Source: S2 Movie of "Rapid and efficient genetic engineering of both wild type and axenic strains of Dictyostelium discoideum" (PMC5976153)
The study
Dictyostelium is a soil amoeba that eats bacteria. Most laboratory work uses mutant axenic strains that can also grow in liquid medium without bacteria. The authors set out methods and plasmids for transfecting and selecting both wild type and axenic cells while they are kept with live bacteria instead of liquid medium.

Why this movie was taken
It belongs to the basic description of the culture method, before any transfection. Dictyostelium cells are filmed with live Klebsiella aerogenes as the food source. In this culture method, washed bacteria are suspended in a phosphate buffer with a little magnesium and calcium, in plastic dishes at 22°C; the caption does not confirm these conditions for this movie. It is a single greyscale transmitted-light view (it looks like DIC), with no fluorescent marker visible. The strain is not stated (wild type or axenic). Frame interval, total duration and scale are not given, and no clock is printed. The file has 700 frames.

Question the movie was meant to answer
How do the amoebae and the bacteria behave, and how does each population change, when they are kept together?

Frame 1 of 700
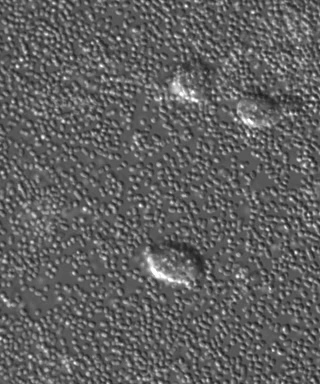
Three Dictyostelium amoebae sit among thousands of Klebsiella, so this is a predator-prey system at the stage where food vastly outnumbers feeders. From other work, amoebae crawl by pushing out actin-driven pseudopods, sense bacterial products such as folate through G-protein-coupled receptors, and wrap actin-rich phagocytic cups around single bacteria. The phagosome then acidifies, fuses with lysosomes and digests the prey; on bacteria, a cell can typically divide every three to four hours. Klebsiella is non-motile, so the amoebae must come to it, and if the medium is nutrient-poor buffer it should multiply little. The movie therefore asks whether grazing depletes the bacteria while the amoebae multiply.

For now the bacteria form a nearly continuous lawn of short rods, some paired or elongated, crowded and piled up in places. The amoebae are well separated, each many bacteria across and thick enough to give strong relief at its edges. Their granular interiors fit vesicles and perhaps swallowed bacteria, although bacteria lying above or below could look similar. The small bare patches in the lawn, including some near the amoebae, may be early grazing or merely uneven settling; one frame cannot show movement, uptake or which explanation is right.

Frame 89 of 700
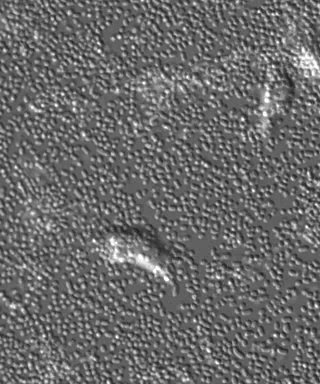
The amoebae are foraging as wide-ranging, individual crawlers, each cropping only a small part of the lawn before moving on. They travel many body lengths, and partway through this interval none is in view before others enter from the edges. The changing count therefore reflects migration, not division or death. Cells shift so far between successive views that I cannot follow individuals reliably, and without a time scale I cannot give a speed.

Their shapes shift between compact and stretched. The long cell now in mid-field tapers to a thin tip, which could be a retracting rear or a narrow protrusion; either fits actin pushing the front out while myosin II pulls in the rear.

One rounded amoeba left a bare patch exactly where it had been sitting, which strengthens the grazing explanation for at least some gaps. Probably it engulfed bacteria there, but pushing them aside or carrying them off would look similar, and no single uptake is resolved. Such gaps later change shape and partly close as neighbours shift. Overall the lawn is barely thinned, so food is still plentiful.

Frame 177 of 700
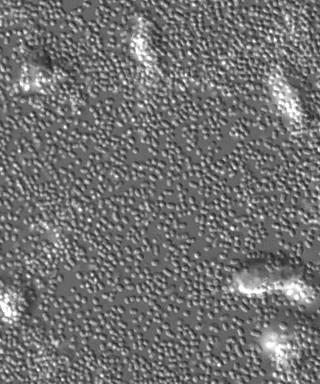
The amoebae keep cropping in short visits, and the repeated passes now seem to be loosening the lawn. Bacteria in mid-field and in the lower half stand farther apart than before, with more bare floor between them. A piled-up patch in the upper field lasted through most of the interval and became less obvious once an amoeba reached its edge, as expected if grazing removes bacteria, although dispersal could contribute.

The lower-left area links gaps to visits. After an amoeba crossed it, larger gaps lay along its path. They barely changed while no amoeba was there, then were rearranged when another approached. The bacteria therefore neither swim nor grow back fast enough to refill bare floor; passing amoebae probably do most of the moving.

Amoeba numbers fell to one and then rose to about six, too erratically to indicate growth. Two rounded cells briefly lay side by side mid-field. They could be newly divided daughters, but a chance meeting is equally plausible, and no cleavage was seen.

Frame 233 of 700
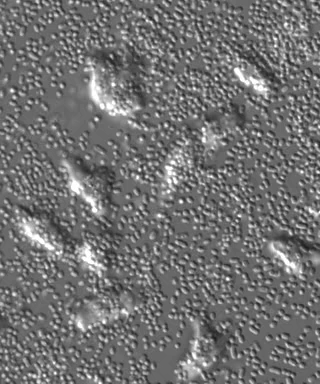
Grazing is now opening the lawn faster, because more amoebae work the same ground before moving on. About ten are in view, the most so far, up from four to seven for most of this interval. The count no longer just swings, so multiplication may be contributing, but no cleavage is visible and immigration could explain it.

The left half, crossed repeatedly, shows the effect best. Small gaps there widened and joined after successive visits, leaving a broad, nearly bare area beside the large amoeba in the upper left. Between these tracks, a patch of aligned rods kept much of its arrangement, again showing that the bacteria stay put unless an amoeba disturbs them. The less-visited upper right remains dense.

No matching pile-up borders the clearings, so uptake by phagocytosis now explains the loss better than pushing aside, although individual engulfments remain unresolved. Any bacterial growth is evidently too slow to offset it here.

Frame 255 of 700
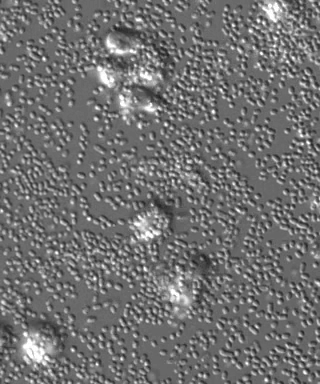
The large amoeba in the upper left has broken into several lobes that still lie close together, the first evidence here that eating may be turned into new amoebae. It first pulled in its irregular outline, rounded up and stayed put while its neighbours crawled past, as Dictyostelium does in mitosis. It then lengthened just as a second amoeba crawled up and touched its end. In the next view there were about three lobes with clefts between them, and later four or five. The visitor probably accounts for one of them, so an ordinary two-way division beside a neighbour could explain the first three. The extra pieces would suggest a multinucleate cell; in other work such cells cut themselves apart with one-sided furrows (PMC7349700). No nuclei are visible, so the daughter count is uncertain.

Elsewhere the count fell quickly from about ten, so that earlier peak was mostly migration. On the right, gaps widened after amoebae passed, while the clearing beside the dividing cell stayed open, so grazing still outpaces regrowth.

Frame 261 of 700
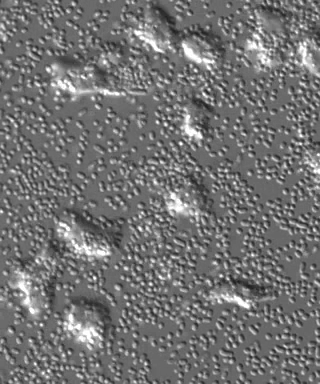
The lobes of the clustered amoeba have now separated and crawled apart as individual cells, which strengthens the reading that it divided. They first spread and elongated side by side. Some then moved toward the right while another stayed to the left, trailing a thin, straight extension that points the way the others went. It could be the remnant of a cytokinetic bridge, an ordinary trailing tail, or a separate filament along which the cell lies. A temporary cluster of separate amoebae could disperse similarly, so the number of daughters remains uncertain.

The departing cells uncovered a tight raft of packed rods exactly where they had sat. The lawn there was already dense, so they evidently left much of it uneaten, and probably drew rods together as they moved.

About a dozen amoebae are now in view, slightly above the earlier peak. The separated cells contribute, but others arrived at the right and lower left, so migration still matters. Below the former cluster, individual rods kept their positions, so only amoebae are moving and reshaping the lawn.

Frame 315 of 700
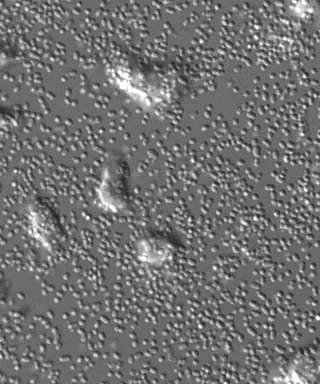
The burst of crowding was temporary: the separated amoebae have dispersed, so about a dozen fell to roughly half, then recovered to seven or eight including those at the edges. Migration still dominates the local count. Two small rounded cells lay side by side in the upper right partway through and soon parted; they may be daughters, but no furrow was seen.

The raft of packed rods uncovered by the cluster kept its place through much of the interval and loosened only late, after amoebae had sat on it repeatedly. A short, straight rod stayed along its lower edge after the cell with the thin extension left. It could be a filamentous bacterium or a shed fragment, so the extension is weak evidence for a division bridge.

The bare ground around the raft first gained scattered bacteria, although a nearby row of rods barely moved. Passing amoebae or settling from above probably supplied them, though slow growth is possible. Renewed visits then opened the ground between the upper and middle amoebae late in the interval, consistent with fast local uptake outpacing this refill, though some displacement is likely.

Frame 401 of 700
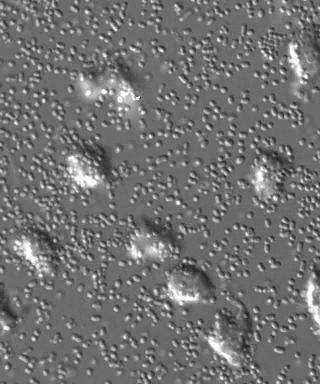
Grazing has now spread from the left half across the field, and it still depends on visits. Mid-field bacteria kept their arrangement while the amoebae worked elsewhere early in the interval. The lawn there thinned only once several amoebae crossed it. One large, elongated amoeba left a broad bare patch where it had lain, and the dense bacteria along its flank also became sparser. Later visitors reshaped the patch. The right half, which had stayed relatively dense, has lost about a quarter of its bacteria and is now as thin as the left, with no dense rim of displaced bacteria, so phagocytosis remains the best explanation for the net loss, although single uptakes are unresolved.

The amoebae number about ten, including those at the edges, after swinging between about five and about thirteen. That midway crowd is as large as any before it, and the low points are higher than early on, which fits slow multiplication on top of migration. Several amoebae touched in pairs, and the upper-left one now looks two-lobed. It could be dividing or be two neighbours in contact, since no furrow was followed to separation.

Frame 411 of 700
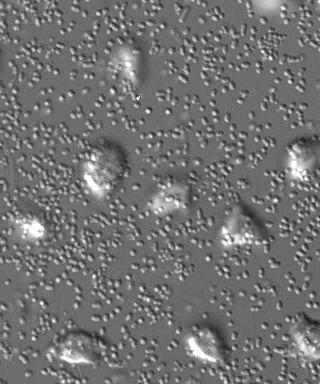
The amoebae keep foraging at a steady density of about eight to eleven in view, so this short interval shows turnover rather than growth. The two-lobed upper-left body is followed by two separate cells nearby, one rounded and one tapering. They may be its two halves, but I cannot tell a finished division from two neighbours parting.

One amoeba behaves differently. The large granular cell left of centre shifts only slightly, and its outline stays mostly rounded while the others cross much of the field. The earlier dividing cell paused like this, so it may be preparing for mitosis, but a well-fed, slow cell would look similar and no furrow is visible.

Contact does not always mean complete grazing. A short row of rods in mid-field keeps its arrangement after amoebae crossed beside or partly over it, and other rods remain where cells had rested. Amoebae probably crawl over many bacteria without engulfing them, which would explain why clearing takes repeated visits.

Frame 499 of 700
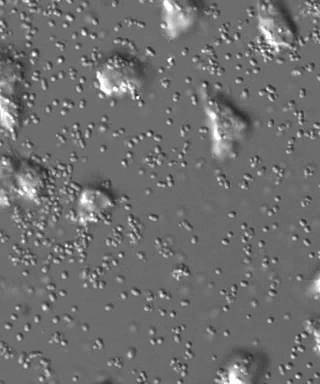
The amoebae have now turned much of the lawn into scattered bacteria, and feeding is clearly yielding new cells. The large rounded amoeba that had stayed put left of centre gave way to two smaller rounded cells, touching on the same spot, which then crawled apart. A third cell was close by, so this is a probable division. Later, in the lower right, another amoeba became smooth and round, lengthened, and was replaced by two small, similar round cells that spread and separated. This is the clearest division so far, although the furrow itself formed between views.

Roughly six to eleven amoebae are in view, so daughters disperse into the migration without raising the local count. Bacterial density between them fell by about 40 percent. The lower right thinned stepwise as groups of two or three touching amoebae passed through, leaving singles, short rows and one compact clump. That clump tightened from a looser cluster after an amoeba sat on it, so amoebae probably drew its rods together. The dense patch left of centre stayed largely intact until amoebae reached it late; bacteria persist beneath them.

Some amoebae carry fine projections, probably filopodia or retraction fibres. They still disperse after touching, with no streaming that would suggest starvation-induced aggregation.

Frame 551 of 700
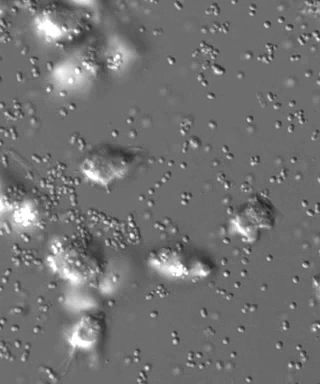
Continued grazing is opening the upper left into largely bare floor while isolated food clusters persist. Amoeba numbers rose briefly to about fifteen midway and fell back to about eleven, too quickly for growth. During that crowding, a very large, thinly spread amoeba, several times its neighbours' area, reached in from the left edge with a curved leading fold, probably an actin-driven ruffle or cup. It may be multinucleate, but touching cells could look similar, and no division was seen.

The amoebae now touch in larger groups. A straight strand once joined two separated cells; it could be a late division bridge or a retraction fibre, since no furrow preceded it. Late on, several elongated cells lay end to end across the food left of centre, like a short stream, but by the next view they were a loose huddle. Brief contact or shared attraction to food therefore fits better than sustained aggregation.

An amoeba blurred because it lay above the focal plane passed over a clump in the upper right, and the clump survived, so close contact with the floor seems to matter. The dense patch left of centre has shrunk but still holds packed rods. Near the left edge, a thin straight strand stayed in place as amoebae came and went, so it is probably a retraction fibre, shed membrane or a filamentous bacterium.

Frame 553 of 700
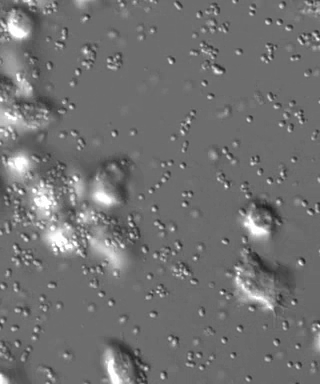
The amoebae are converging on the densest remaining food, the patch left of centre, but mostly without clearing it. Three or four now overlap or border it, perhaps drawn by folate from the bacteria, although chance encounters would look the same. Many bacteria stay sharp against blurred, bright cell bodies, so these amoebae probably lie above them. The packed rods at the patch's right end keep their arrangement, while those farther left are partly rearranged.

The upper left supports the earlier idea that contact matters. Lifted amoebae have moved off toward the left edge, and a compact clump beneath one remains in place. The mid-field amoeba has also moved off the old compact clump it had covered, which looks much as it did before the cell arrived, so that visit left it uneaten.

A spread amoeba with fine projections now sits beside a more rounded one on the right. It could be the mid-field cell after crawling there, and no furrow suggests division. About eleven or twelve amoebae are in view, essentially unchanged, so this brief interval shows redistribution, not growth.

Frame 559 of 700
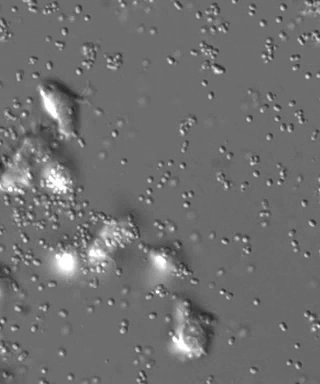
The amoebae are grazing unevenly: one area of scattered food was cleared while the crowded patch left of centre largely survived. In the lower middle, a small cluster of rods disappeared after amoebae reached it, and bare floor surrounds the cell now there. Phagocytosis probably removed them, though some may lie beneath or stick to that cell.

Several amoebae worked over the patch, leaving a bare hollow within its left part. Bacteria there were at least rearranged, and some were probably eaten. The short packed row at the right end kept its arrangement even as another amoeba came to overlap it, again suggesting that overlap alone does not ensure engulfment.

One cell at the patch briefly bore several stiff, finger-like projections, and the newly arrived elongated amoeba in the upper left has fine branched ones. The first fit actin-filled protrusions; the branched ones could instead be retraction fibres. The spread and rounded cells on the right left over that edge. With about seven or eight amoebae now in view, the fall again reflects migration.

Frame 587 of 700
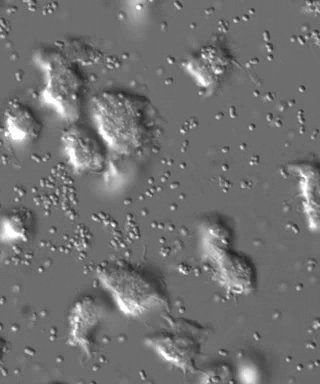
The amoebae are crowding onto the remaining food, and about fourteen to sixteen are now in view, among the highest counts so far. Numbers dipped to about seven or eight partway through and then roughly doubled within a short stretch, too fast for division, so arrivals explain most of the rise. The two-lobed body right of centre could be one dividing cell or two overlapping, as no furrow has been followed.

Several amoebae twice lined up in touching rows in the lower field, some joined by thin strands. The first row soon broke up, which argues against starvation streaming; chance contact or shared attraction to food is more likely. Touching groups are nevertheless larger than when food was plentiful.

The old compact clump right of the packed patch outlasted several amoebae that passed over or beside it, then shrank to a few rods late in the interval when a spread cell settled on it. Phagocytosis or dispersal could explain that loss. The packed patch itself largely survives, though its right end is newly rearranged. Fine filopodia or retraction fibres fringe several spread cells.

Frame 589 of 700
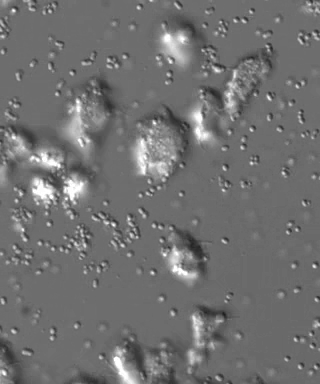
The amoebae have shifted their effort onto the upper-left part of the packed patch, where three small, compact bodies now crowd over bacteria that were exposed a moment ago. They could be separate arrivals or lobes of a dividing or spread cell, as no furrow is visible. Rods stay sharp along their lower margins, so at least some food there is still uneaten, while the rows farther right keep their arrangement.

In the upper right, an amoeba that overlapped a clump has apparently moved off, leaving bacteria where it lay, again showing that contact does not guarantee phagocytosis. The two-lobed body right of centre is gone, and single cells now lie to its left and below. Crawling or separation would fit equally, so it adds no evidence for division. About thirteen to fifteen amoebae remain in view, so this brief step shows rapid redistribution with little measurable feeding or growth.

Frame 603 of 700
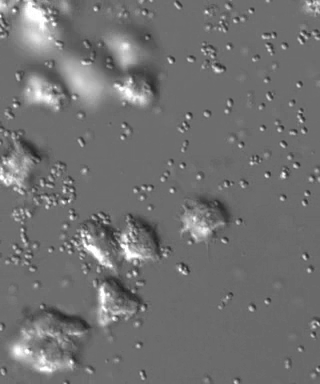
The amoebae are still working the remaining food patchily, and being overhead is clearly not the same as grazing. In the upper left, a shifting group of five or six cells has gathered, most blurred because they lie above the focal plane. One isolated rod kept its place and tilt while several cells passed over it, so lifted cells probably do not press phagocytic cups against the floor.

Cells closer to the floor do more. A large spread amoeba, then others, crossed the right part of the packed patch, and its once-stable rods are now rearranged, some probably eaten. The upper-left clump was uncovered and now forms a ring around bare floor.

The mid-field amoeba uncovered the small remnant of the old clump it had lain on, still in place, and a spread cell that crossed it later did not remove it, so even close visits can leave a few clustered rods uneaten. Fine fibres trailing from retreating cells are probably retraction fibres. Numbers fell to about eight, then returned to eleven or twelve, which fits migration; no furrow was followed.

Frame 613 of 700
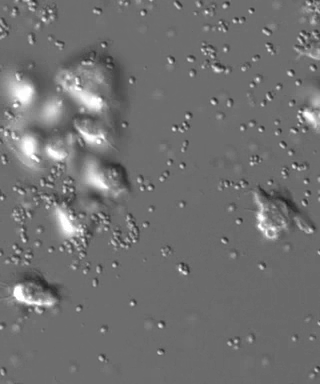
The amoebae are regrouping around the food left of centre, while the bacteria themselves hardly change. The cells in the lower field dispersed, and by the end seven or eight amoebae crowd between the upper left and the packed patch. Folate from the bacteria could be drawing them in, but chance crowding is possible; they touch as a loose huddle, not a head-to-tail stream.

Several of these cells are lifted out of focus, and the tilted rod beneath them still keeps its place, as does a nearby short row. This strengthens the idea that amoebae overhead often leave floor-bound prey uneaten.

The two amoebae that lay below the patch moved off two clusters, one a partial ring around bare floor, which had been there before they arrived and changed only slightly under them. Both then largely persisted, so even cells in close focus can sit on packed food and leave most of it.

On the right, fine stiff projections, probably filopodia or retraction fibres, fringed a spread cell. Numbers dipped to about nine and returned to about twelve, with no furrow seen, so migration still explains the count.

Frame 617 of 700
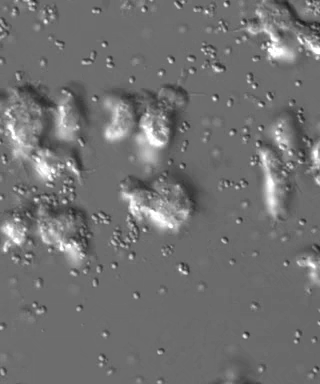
The amoebae have loosened their lifted huddle in the upper left and spread along the remaining food, so this short interval is redistribution. They first fan out into an arc, then separate into smaller groups. Several now show sharper, granular interiors, suggesting they have come closer to the floor, where phagocytic cups can reach bacteria. Two now cover the lower-left food, and their feeding cannot yet be judged.

The bacteria still respond little: the tilted rod stays put, and the small packed cluster and partial ring beside it largely keep their arrangement as a large two-lobed body settles alongside. That body may be two overlapping amoebae or one cell dividing, as no furrow was followed. The lower-left amoeba has left a few bacteria behind.

In the upper middle, a smooth rounded lobe beside one cell could be a pressure-driven bleb or a small neighbour. About fifteen amoebae are in view; arrivals at the right and upper right explain the rise better than division.

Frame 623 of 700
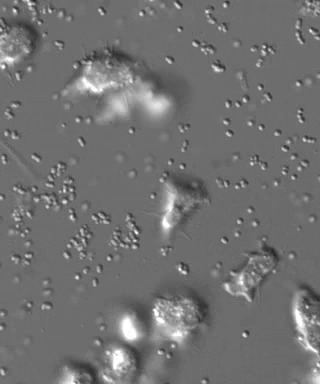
The amoebae have left the food patch left of centre with much of it uneaten, so this visit was mostly a crossing. The group moved off its lower side within a short stretch, and several cells now lie in the lower field. The clump and partial ring they overlapped persist with little rearrangement, and the tilted rod has still not moved. The two lower-left cells, whose feeding I could not judge before, have uncovered packed bacteria, so they did not clear that food.

Several isolated bacteria in the group's path are gone. Some had shifted before the cells arrived, so phagocytosis and displacement are both possible. Scattered rods may be easier to engulf than packed, firmly attached ones, but that is a guess.

The two-lobed body was followed by a rounded granular cell beside a lifted neighbour, with no furrow, so overlap is more likely than division. Spiky projections on the angular cell on the right are probably filopodia or retraction fibres. About ten or eleven amoebae remain, and departures explain the fall.

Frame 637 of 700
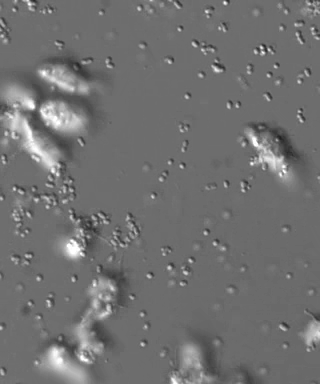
The amoebae are using up the loose bacteria while the packed food left of centre again survives their visits. Several cells swept through the right half and soon left. Fewer scattered bacteria remain from there toward mid-field, so phagocytosis probably removed some, though some were shifted and others may lie under the amoeba now there. By contrast, an amoeba partly covered the partial ring without clearing it, and the tilted rod stayed put beneath another crowd.

In the upper left, crawling cells briefly showed a round, sharp-rimmed compartment wider than a bacterium. It could be a contractile vacuole, which collects and expels water in dilute medium, or a macropinosome or fluid-filled phagosome; no filling or emptying was followed.

In the lower left, a narrow neck joins two lobes where a compact two-part body lay shortly before. This may be late cytokinesis, but a stretched cell or two touching neighbours would fit too. Numbers rose to about thirteen, fell to about eight, then recovered to about twelve, again too erratically for growth.

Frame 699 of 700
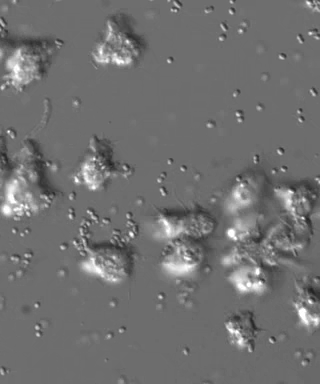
The amoebae end the film having turned a nearly continuous lawn into scattered bacteria, and at last they remove some packed food. Early in this interval a huddle worked over the ring left of centre and reshaped it, so it did not survive intact; the remade cluster then kept its form until amoebae reached it again at the end. In the upper field, a small clump vanished after an in-focus amoeba crossed it. Left of centre, another amoeba lying close to the floor settled on the upper packed rods that had outlasted many visits, and most of them are gone, as is the tilted rod beside them. Phagocytosis is likely, although some rods clung to that cell's edge and others may lie under the amoebae now there.

The amoebae repeatedly formed touching groups of up to ten or so and short lines, but these broke up or crawled away, so no lasting aggregation stream appears. The count fell to about six or seven and ended near fifteen, many huddled on the right; that jump is arrivals. From three at the start to about ten on average now, multiplication probably adds to migration, in keeping with the divisions seen earlier.

Round compartments in one rounded cell could be contractile vacuoles or phagosomes. A curved strand in the upper left stayed put, perhaps shed membrane or a filamentous bacterium.

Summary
Dictyostelium amoebae eat their way through a nearly non-moving bacterial food supply, so where and when Klebsiella disappears depends on where amoebae crawl. At frame 1, three amoebae sit in a nearly continuous lawn. By frames 89-177 they forage singly, and gaps open along their paths while overall bacterial density hardly changes. From about frame 180, when more amoebae are present, density falls steadily: by frame 233 repeated visits have joined the gaps, and by frame 401 the right half is as thin as the left. Between frames 499 and 551 the lawn becomes scattered bacteria plus a few packed clusters. By frame 699 bacterial density between amoebae is only about a tenth of the starting value. Loose bacteria go first; some packed ones are lost only near the end. Phagocytosis best explains the net loss, since no matching pile-ups border the clearings, but I never resolved a single engulfment.

About two or three amoebae are in view on average before frame 173, about six from 177 to 233, and about ten near the end, with swings from none to about fifteen. Migration drives the swings, but divisions occur: one clear (frames 439-449), one probable (411-417) and one possible multiple split (247-261). As food runs short, amoebae touch in larger groups and short lines (for example frames 547 and 661-673), but these disperse, so no lasting stream forms. The frame interval is unknown, so I cannot give rates.

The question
The movie answers this largely. Behaviour is clear: amoebae crawl, change shape, touch and separate, whereas bacteria mostly stay put unless amoebae disturb them. Bacterial decline is also clear within this field (compare frames 1, 261, 551 and 699), and any regrowth is too slow to offset it. Without a bacteria-only control or resolved uptake, however, the loss cannot be assigned entirely to feeding.

Amoeba increase is well supported in direction but not in size. The average number in view rises several-fold and divisions are seen, but cells cross the field edges freely, so growth and immigration cannot be separated. A wider or enclosed field with tracked lineages would be needed to measure multiplication.

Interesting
1. Packed clusters and the tilted rod outlast repeated visits (frames 551-637), yet packed rods disappear after amoebae lying close to the floor settle on them (frames 667-675 and 685-693). Firmly attached prey may be harder to engulf, or lifted amoebae may not touch it. Close focus alone is not enough, since two such cells left clusters in place (frames 603-605). Survival is well supported; the cause is not. Film fluorescent bacteria and an actin reporter in three dimensions, comparing loose with surface-bound prey.

2. Amoebae may gather bacteria as they move. A packed raft lay exactly where a cluster had sat (frames 259-263), and a loose cluster tightened into a lasting clump after an amoeba covered it (frames 447-479). Most later clumps uncovered by amoebae were already there before the cells arrived, so egestion is not needed to explain them. Confidence in gathering is moderate. Labelled bacteria tracked beneath single amoebae would test it, and a pH-sensitive dye would show whether any had passed through acidic phagosomes.

3. One large amoeba apparently split into three or more cells (frames 247-261), suggesting a multinucleate cell. Confidence is low because a neighbour touched it just before the split; by contrast, the two later divisions gave two cells each. Nuclear and membrane markers with lineage tracking would decide.

